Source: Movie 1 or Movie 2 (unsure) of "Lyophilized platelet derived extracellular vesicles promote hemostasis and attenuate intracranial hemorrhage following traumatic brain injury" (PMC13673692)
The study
The authors test freeze-dried vesicles made from human platelets in clotting assays, in mouse bleeding and brain injury models, and on cultured human brain microvascular endothelial cells (BECs), whose layer serves as a model of a vessel barrier.

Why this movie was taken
It belongs to the gap-area assay. BECs were grown to confluence in 96-well plates and imaged on an Incucyte. The three movies show an untreated layer, a layer given thrombin (2 U/mL), and a layer given LPEVs for 30 min and then thrombin. Which condition this file shows is unsure: file order fits untreated or thrombin alone. Single greyscale transmitted-light panel with no fluorescent marker. The methods give one image every 20 min for 3 h; the printed clock runs from 0 h 0 min to 2 h 0 min in the usable frames. Scale bar 400 µm; field 0.80 x 0.66 mm.

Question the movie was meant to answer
Does the area covered by cells, and the space between them, change over time in this condition?

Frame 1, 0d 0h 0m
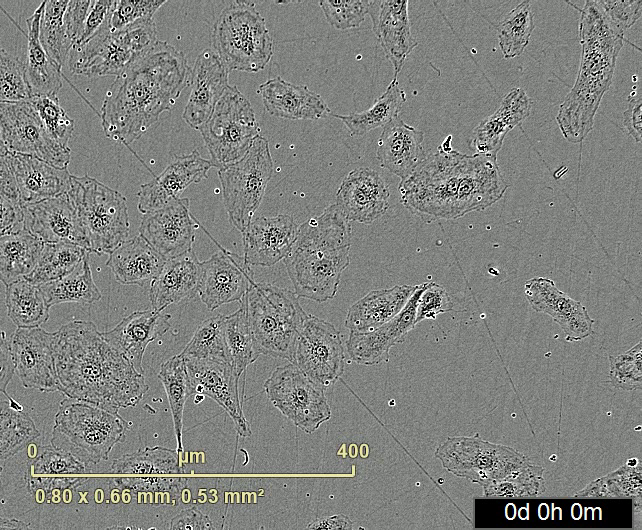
Brain microvascular endothelial cells line cerebral capillaries and restrict leakage by holding tightly to one another. In general, VE-cadherin and claudin-5 seal the contacts, cortical actin braces them, and focal adhesions anchor each cell to its matrix. Thrombin is known to cleave PAR1 and activate RhoA and ROCK, so that myosin pulls on actin and gaps open within minutes, often closing again over an hour or more. The assay asks whether the cell-covered area shrinks or grows, and whether platelet vesicles alter that response; which treatment this well received is uncertain.

At clock zero the layer is already discontinuous. On one side the cells form a cobblestone-like island, many meeting along shared borders, though bare spaces remain between them. On the other side, single cells and small clusters sit far apart, separated by spaces wider than a cell. Retraction of cells from a full sheet would hardly open such expanses without many cells detaching, so this field was probably sparse beforehand. Most cells are flat, with granules, probably organelles, gathered around their nuclei and thin margins spread on the substrate; a few are narrow or drawn into tails. They look adherent rather than rounded up, but one frame cannot tell whether they are spreading or retracting, and unlabelled contacts cannot show whether junctions are sealed.

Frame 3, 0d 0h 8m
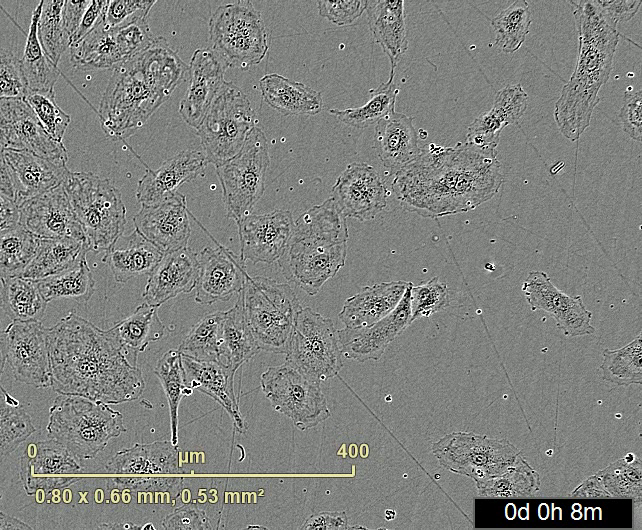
The endothelial cells are remodelling their edges individually, with no contraction shared across the layer, and the covered area stays at just over half the field. In the three-cell cluster beyond the island, the elongated middle cell draws back its pointed end, while its small neighbour flattens out on the far side and remains in contact. Nearer the upper edge, one cell withdraws the short process that almost met a narrow neighbour, rounding its outline and leaving a clear space; the large binucleate cell spreads its margin slightly toward the island. At the island's free border, one small cell begins to thicken around its nucleus and narrow its margin, the first hint of inward pull.

Probably Rac-driven actin growth pushes margins out where adhesions form, while RhoA and myosin pull tails in where they release, so local gains and losses cancel. Thrombin usually causes many cells to contract together within minutes. Its absence here fits ordinary motility or a response only just starting, but does not identify the treatment, since the time of dosing is unknown. The printed 4-minute steps disagree with the stated 20-minute imaging interval, although 20-minute steps would stretch these frames far beyond the stated 3 h, so the printed clock is the better guide.

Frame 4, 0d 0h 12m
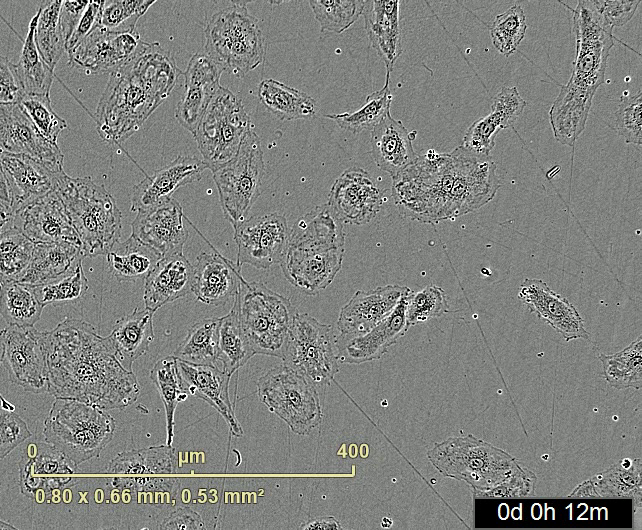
Many endothelial cells now pull their bodies inward at once, a more shared response than the piecemeal edge movement so far. At the island's free border, a small cell draws in part of its thin margin and becomes compact and thick, while the spindle-shaped cell above it condenses into a ridge. Several neighbours, and cells beyond the island, thicken around their nuclei but keep a flat skirt; a focus shift could exaggerate this, but not easily explain the small cell's changed outline.

Probably RhoA–ROCK-driven myosin is tightening the actin network while adhesions hold many margins in place. That would explain why some spaces widen slightly and narrow bridges persist, with little overall loss of covered area. The earlier absence of shared contraction therefore no longer holds: this frame leans toward a thrombin response, with or without vesicle pretreatment, though handling or a medium change could also trigger contraction.

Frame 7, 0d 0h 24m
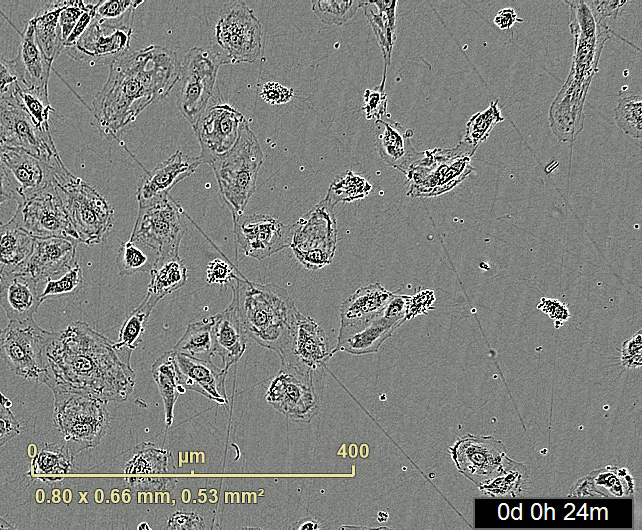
The contraction has become a collapse: endothelial cells are pulling in their margins faster than they can re-spread, so the covered area now clearly falls, from about 53% to 43% of the field. Small and lone cells give way fastest, on both sides. By mid-interval the elongated cell far from the island has shrunk to under half its area as a compact, spiky body, lone cells near the upper edge are condensing too, and the small cell at the island's border has balled up with a single tail. The large binucleate cell holds its spread until late, when its border thickens and folds inward, leaving narrow links to its neighbours.

The spikes are probably retraction fibres, membrane strands still held at adhesion sites while myosin drags the cortex inward. Broad cells deeper in the island stay flatter, perhaps because they have more adhesions or because neighbours share the pull through junctions.

This strengthens the case for a thrombin-type RhoA–ROCK response and makes an undisturbed untreated well less likely. However, weakened matrix adhesion would also round small, lightly anchored cells first, and shape alone cannot separate the two. Few cells seem to have detached, so the area loss is mostly shrinkage.

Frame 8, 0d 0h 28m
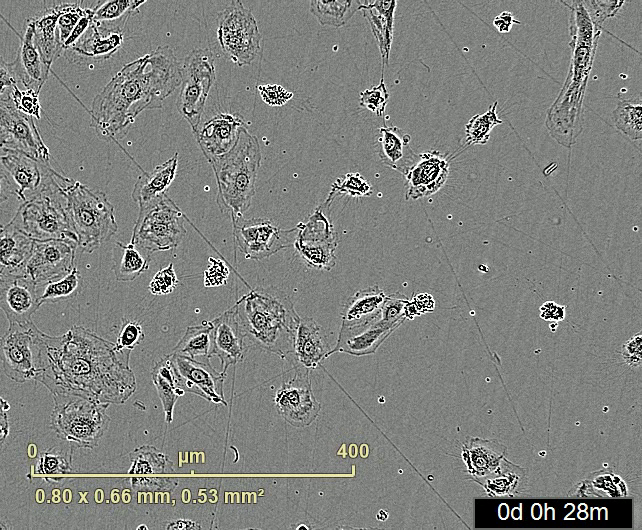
The contraction is now pulling endothelial cells off one another as well as shrinking them. The large binucleate cell, folding at its border before, collapses into a compact body ringed by fine radial fibres, and the link it had kept to its elongated upper neighbour thins to a few strands. At the island's edge, a chain of touching cells breaks: two members round up separately, leaving bare substrate between them. The cell-covered area falls again, still mainly by shrinkage.

Probably myosin tension now exceeds what junctions and peripheral adhesions can bear. The remaining strands and radial fibres suggest that anchors let go unevenly, and that some membrane stays attached where the cell has withdrawn. Contact with neighbours therefore protects only partly, as the broken chain shows, while several broad cells within the island stay flat. The long cell on the sparse side yields only in part: its body narrows into a thick cord while its far end stays spread. This uneven response fits thrombin, but general adhesion loss or stress remains possible.

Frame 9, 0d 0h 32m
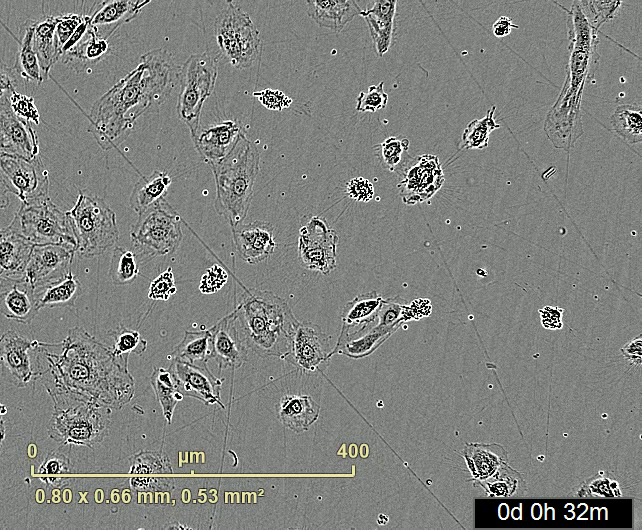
Contraction is now cutting the last links between endothelial cells and reaching cells within the island. Near the upper edge, a small spiky cell loses the process joining it to the cell above. In mid-field, a tailed cell pulls in to a compact, knobbly body trailing fine strands, and the pair below it loses its bridge. Beside the island, a small cell drops its tail from a broad neighbour and condenses, leaving that neighbour flat. Within the island, one broad cell's upper margin folds into a thick ridge, widening the space beside it.

Probably each contact fails when myosin pull exceeds what its remaining junctions or adhesions can hold, and the knobbly surfaces may be blebs or crumpled spare membrane. The covered area falls further without obvious detachment. The long sparse-side cell is contracting too, its body now a thick cord with fibres running into a flat far end, yet that end holds. Isolation alone therefore does not predict full collapse; cells may differ in thrombin sensitivity or adhesion strength. No general re-spreading is visible yet.

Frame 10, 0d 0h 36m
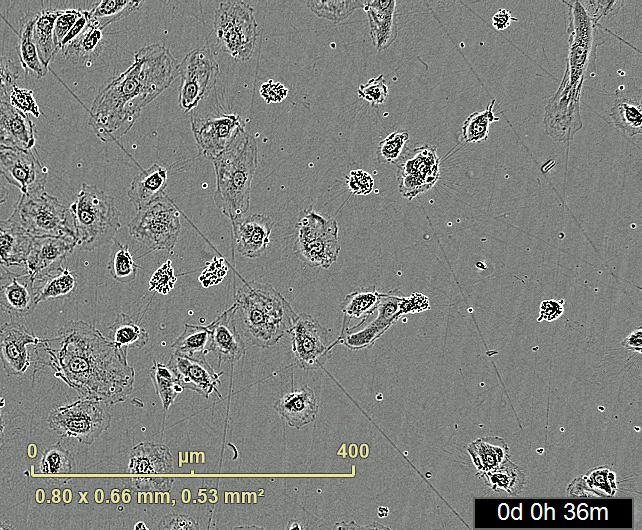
The contraction is losing its uniformity: some endothelial cells still retract, while a few near the island begin to flatten again. In the upper mid-field, the small tailed cell pulls in to a compact, knobbly body, and a cell nearer the island gives up the tail that reached its lower neighbour. Yet the broad island cell that had folded its upper margin into a ridge now has a thin, ragged edge there, and the small cell beside the broadest one shows a wider, thin skirt around its thick centre.

Probably myosin tension is easing in these cells, letting actin-driven protrusion extend the margin where adhesions survived. In other endothelia, RhoA activity falls as thrombin receptors desensitise, but no signal is measured here. The fully collapsed cells stay compact, so covered area has not clearly recovered. Local unfolding of a crumpled margin, or a slight focus change, could also produce part of this flattening.

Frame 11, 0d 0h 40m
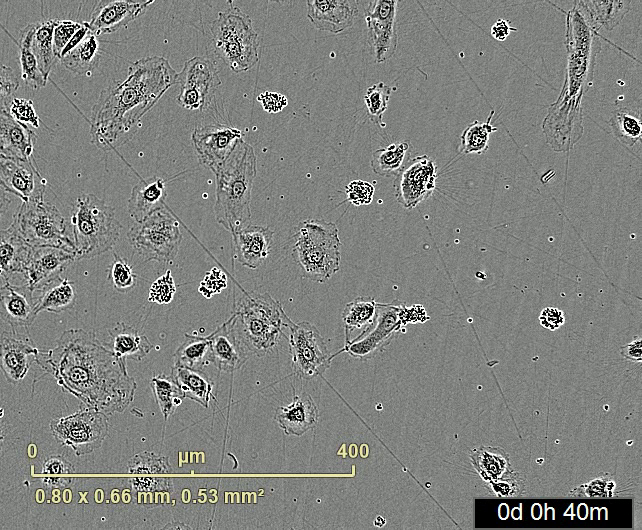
Recovery is spreading beyond the island: several contracted endothelial cells are relaxing and pushing thin margins out again, while the most compact ones stay put. The large binucleate cell that had collapsed into a knobbly mass now has a smoother outline with a narrow flat rim, and the small cell above it gains a pale skirt. In mid-field, the broad cell flattens its thickened border. Beside the broadest island cell, the small neighbour extends ragged protrusions around a still-thick centre.

Probably myosin tension is falling, so that Rac- and Arp2/3-driven actin growth can move the edge out, using spare membrane from blebs or folds. Fibres still radiating from the binucleate cell suggest that surviving anchors may help guide this. Such quick reversal argues against death or general adhesion loss in these cells and suits a transient thrombin response, though treatment remains unproven. The area regained is small, and gaps stay wide.

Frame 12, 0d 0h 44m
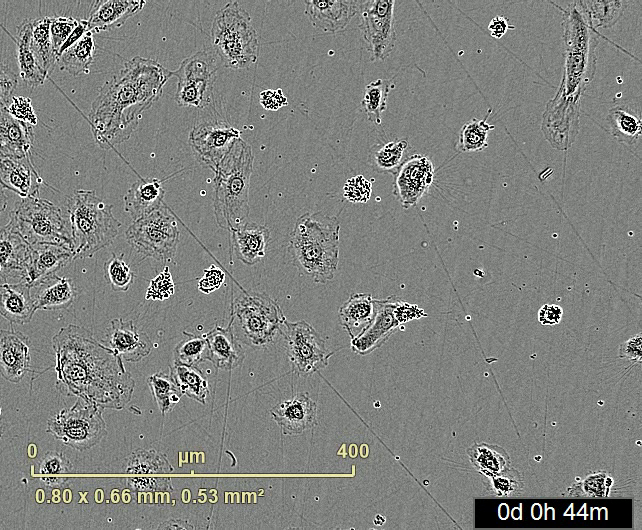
Endothelial cells are re-spreading while some still lose connections, so edge recovery does not yet restore the layer. In the three-cell cluster, the upper cell widens its thin skirt, but the elongated cell withdraws the process that reached the flat cell beside it, leaving only a short stub on that cell. The broad mid-field cell flattens and enlarges, and a small tailed cell at the island's edge broadens too. Against this trend, the small cell above the large binucleate cell pulls back part of its new skirt, and the knobbly cells remain compact.

Probably actin-driven protrusion now outweighs myosin pull along well-anchored margins, while narrow bridges, with few adhesions to share the load, still fail. The mid-field cell's straight, dark-marked side may be a ruffled or tensioned edge that is not advancing. Recovery is thus local and partly reversible; covered area rises slightly at most, and wide gaps persist.

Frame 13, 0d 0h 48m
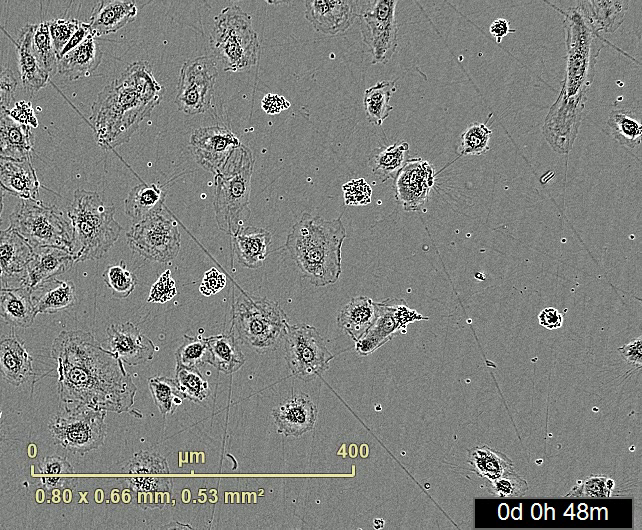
Re-spreading has now caught up with retraction: endothelial cells that kept some flat margin are extending it, while the most compact cells remain locked in contraction. The small cell above the large binucleate cell, which had just pulled back, flattens into a skirt again beside it, and a small cell nearer the upper edge widens too. The broad mid-field cell advances on the side away from its straight, dark edge; that edge itself holds its line, moving forward only at its upper corner. At the island's free border, one cell pushes out a thin, lobed margin.

Probably actin polymerisation is driving these lamellipodia as myosin tension falls, and new adhesions hold the gains. In umbilical vein endothelium, Rac1 activity returns 30–60 min after thrombin and is needed for recovery (PMC4254100). Knobbly cells may lack enough peripheral adhesions to start, or may still be under high tension.

Recovery still does not ensure contact: near the upper edge, a large island cell withdraws the corner that met its neighbour, opening a clear gap. Covered area has stopped falling but is not yet rising, at little over a third of the field, so gains and losses nearly cancel. The slow reversal continues to suit a transient thrombin response without identifying the treatment.

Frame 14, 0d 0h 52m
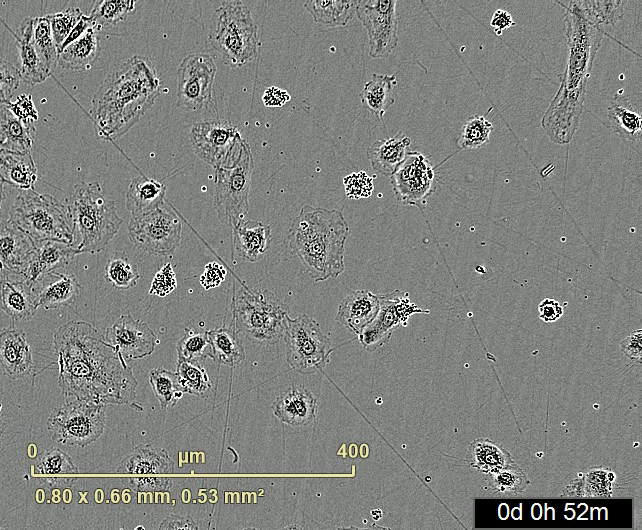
Re-spreading continues, and endothelial cells that had stayed thick are now joining it. The small cell beside the broadest island cell fills in its ragged protrusions to form a smoother, fan-like thin margin. In the three-cell cluster, the spindle-shaped middle cell loses much of its thickness and flattens against its upper neighbour, although the small outer cell stays knobbly and drawn out into a spike. Near the lower edge of the sparse side, the smaller cell of a pair also widens its skirt.

Probably separate protrusions are merging into continuous lamellipodia as branched actin fills the spaces between them and new adhesions hold the edge. Within the island, a thick-centred cell's skirt lies closely against the cell below, so spreading may be restoring contact; whether cadherins have rejoined is invisible here.

The most compact, knobbly cells show no clear flattening, including two beside spreading neighbours, so local conditions alone probably do not decide recovery. Covered area hardly changes, and wide gaps remain.

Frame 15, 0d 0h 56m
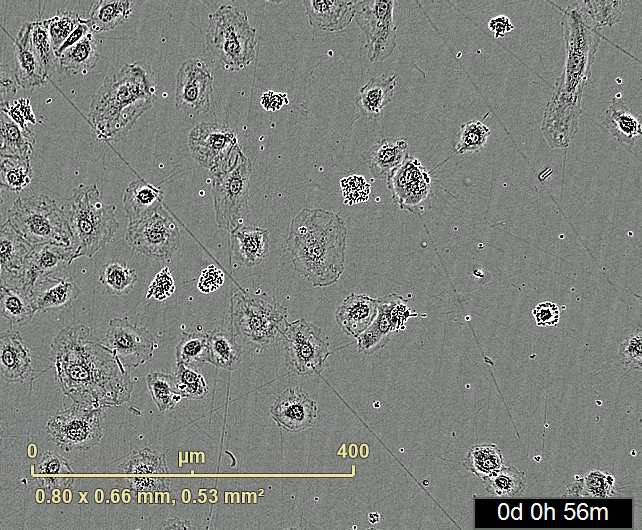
Re-spreading is now closing some spaces inside the island as well as widening free edges. The broad cell on the inner side of a narrow gap loosens the thick ridge at its corner into scattered dark spots, and its thin margin meets the neighbour across the gap. Just below, two smaller cells extend skirts toward each other until they almost touch or overlap. Beyond the island, the spindle-shaped cell of the three-cell cluster flattens along most of its length, while the small outer cell beside it stays thick and spiked, and the lower cell of the sparse-side pair widens again.

Probably falling myosin tension releases folded cortex while lamellipodia carry margins forward. In other endothelia, such contact lets cadherins re-engage and rebuild junctions, but thin edges may simply overlap here.

The two knobbly cells beside the island remain compact, with no clear flattening, so recovery is still split between cells. Covered area rises very little; closure occurs only where neighbours were already close, and the wide sparse spaces remain beyond reach.

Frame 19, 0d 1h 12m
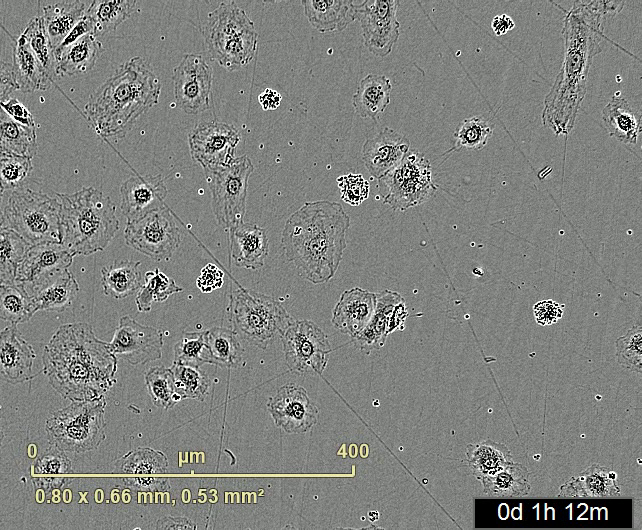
Recovery now reaches the most contracted endothelial cells, so the knobbly state is reversible at least sometimes. Of the two compact cells beside the island, the inner one stays knobbly for most of the interval, then abruptly breaks into flat, pointed lobes around a crumpled centre; its outer neighbour remains compact. In the three-cell cluster, the small outer cell changes from knobs to coarse folds and parts from its spike, which stays behind on the substrate as a short fragment, while the spindle-shaped cell flattens beside it. The large binucleate cell also pushes a ragged margin outward around much of its border.

Probably tension fell enough for actin-driven protrusions to find new adhesions, drawing on membrane stored in folds or blebs. The delayed, sudden start suggests a threshold in each cell, and weakens my idea that knobbly cells simply lack the adhesions to begin.

Margins still trade places: the largest lower island cell withdraws its edge facing the gap while extending the opposite one, and the long sparse-side cell tapers its lower end. Covered area now rises measurably for the first time, to about 40% of the field, but wide gaps remain.

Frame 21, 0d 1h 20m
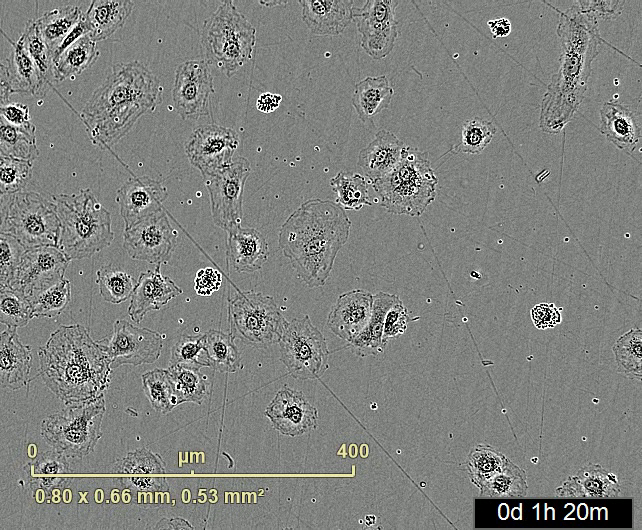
Recovery is now running through the most contracted endothelial cells one at a time, and each flattens fast once it starts. The inner knobbly cell beside the island, lobed and crumpled at the start, becomes a flat polygon with a visible nucleus and reaches its small neighbour. The knobbly cell beside the large binucleate cell stays compact through mid-interval, then breaks into ragged protrusions that reach toward that cell, whose own margin keeps widening.

This further delayed, abrupt release supports a threshold in each cell: probably myosin tension must fall far enough for protrusions to grip the matrix, after which folded membrane pays out quickly.

In the three-cell cluster, the small outer cell follows more gently: its coarse folds gather into a thick centre and a thin rim fans out around it, leaving a sharper border with the spindle-shaped cell beside it.

Several knobbly cells remain, including the one next to the freshly spread polygon. Covered area rises modestly; wide gaps persist.

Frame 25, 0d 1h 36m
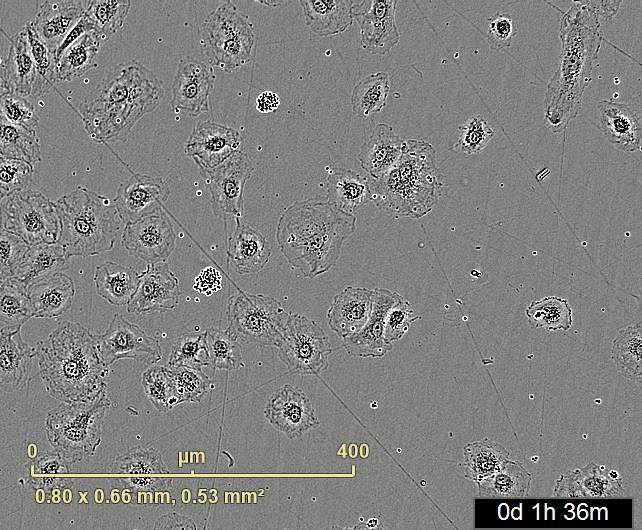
Recovery now reaches an isolated, tightly contracted endothelial cell, so release does not require contact with a neighbour. The knobbly cell alone on the sparse side stays compact at first, then breaks into an irregular, folded body and flattens into an oval with a visible nucleus and thin rim. The cell beside the large binucleate cell completes its spreading and meets that cell's widening margin; the small compact cell near the upper edge gains a faint skirt.

Probably each cell crosses its own tension threshold, after which protrusions grip the matrix and use stored membrane. Within the island, the freshly spread polygon fills in its points to form a rounder margin, and a broad cell advances until it meets its neighbour across a gap. Still, the polygon's thin bridge to the cell above breaks, and a cell beyond it tapers to a narrow link.

Two knobbly cells remain compact. Covered area rises, but the sparse side stays mostly bare.

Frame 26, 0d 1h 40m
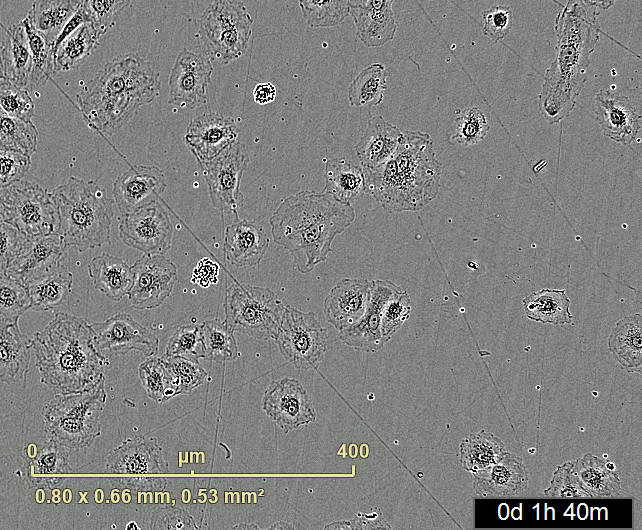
Re-spreading endothelial cells are now smoothing and consolidating their margins more than gaining new ground. The recently released polygon beside the island loses its dark, folded corner and becomes rounded. It keeps a close border with its small neighbour and nearly regains the cell above, whose bridge had broken. On the sparse side, the isolated oval cell flattens into an angular shape with pointed corners. In the three-cell cluster, the small outer cell keeps a smooth rim, and the spike fragment left lying off its edge disappears, taken up by the advancing margin or washed away.

Probably local protrusions are joining into continuous lamellipodia as folded cortex pays out, with new adhesions pinning the corners. The isolated cell's continued progress supports the idea that release does not need a neighbour.

Gains remain local: the broad island cell loses a fine process near its neighbour, leaving a narrow space, and the broad mid-field cell's lower border becomes ragged and slightly indented. The two knobbly cells stay tightly compact, still short of release. Covered area rises little, and wide gaps persist.

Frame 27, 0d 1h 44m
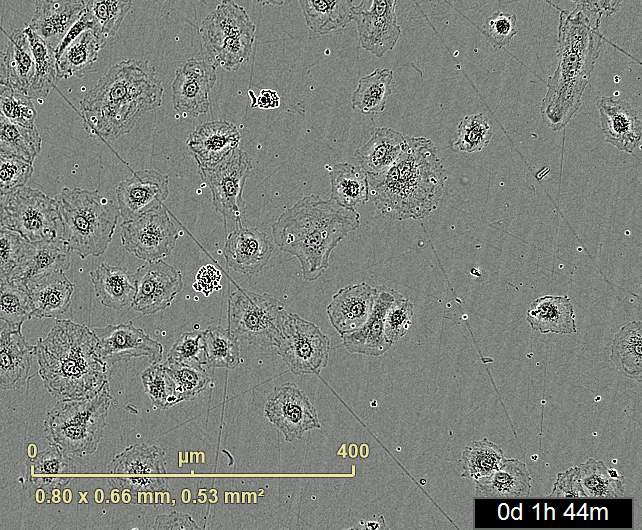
The last two knobbly endothelial cells stay locked while the others keep adjusting their margins. The one nearer the upper edge keeps its compact, knobbly body; a dark sliver now lies beside it with a clear space between them, more likely loose debris or a shed fragment than a protrusion. Its counterpart beside the island also stays thick, with slightly looser knobs. Both have now been contracted for over an hour, probably because myosin tension has not yet fallen far enough for their protrusions to grip the matrix.

The isolated sparse-side cell broadens into a flat, near-rectangular sheet, and a folded cell in the upper part of the island opens its thick corners into a fan-like margin. Contacts still shift: the recently released polygon now meets the cell above at a narrow point, whereas its small neighbour draws back until they share little more than a tip. Nearby, two broad cells bring their margins closer across a slit. Such point contacts need not be sealed junctions. Covered area rises slightly; wide gaps remain.

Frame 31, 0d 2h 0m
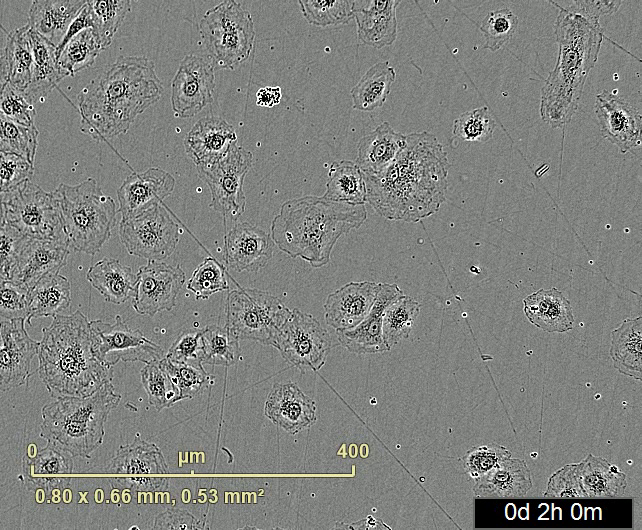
The last tightly contracted endothelial cell beside the island now releases, while the one near the upper edge does not. The island-side cell first loosens its knobs, then grows short points around a crumpled centre, and within the final two frames flattens into a small angular sheet with a visible nucleus. Folded cortex probably pays out once myosin tension drops and protrusions grip the matrix, the same delayed, abrupt sequence as in its neighbours. The dark sliver beside the upper cell disappears, and that cell stays compact, with no spread margin.

Cells already spread mostly redistribute their margins. The broad mid-field cell draws in its lower point while extending toward the small cell above it, and the flat cell at the island's lower edge narrows into a spindle with a fine tail. Covered area rises only slightly, to about 46% of the field, against about 53% at the start and 36% at its lowest, so somewhat over half of the loss has been regained. The contraction was therefore reversible in nearly every cell but not fully reversed. That suits transient thrombin signalling without proving it; in umbilical vein layers given less thrombin, the barrier recovers within about an hour (PMC4254100), faster than the shapes recover here. The spaces on the sparse side remain open.

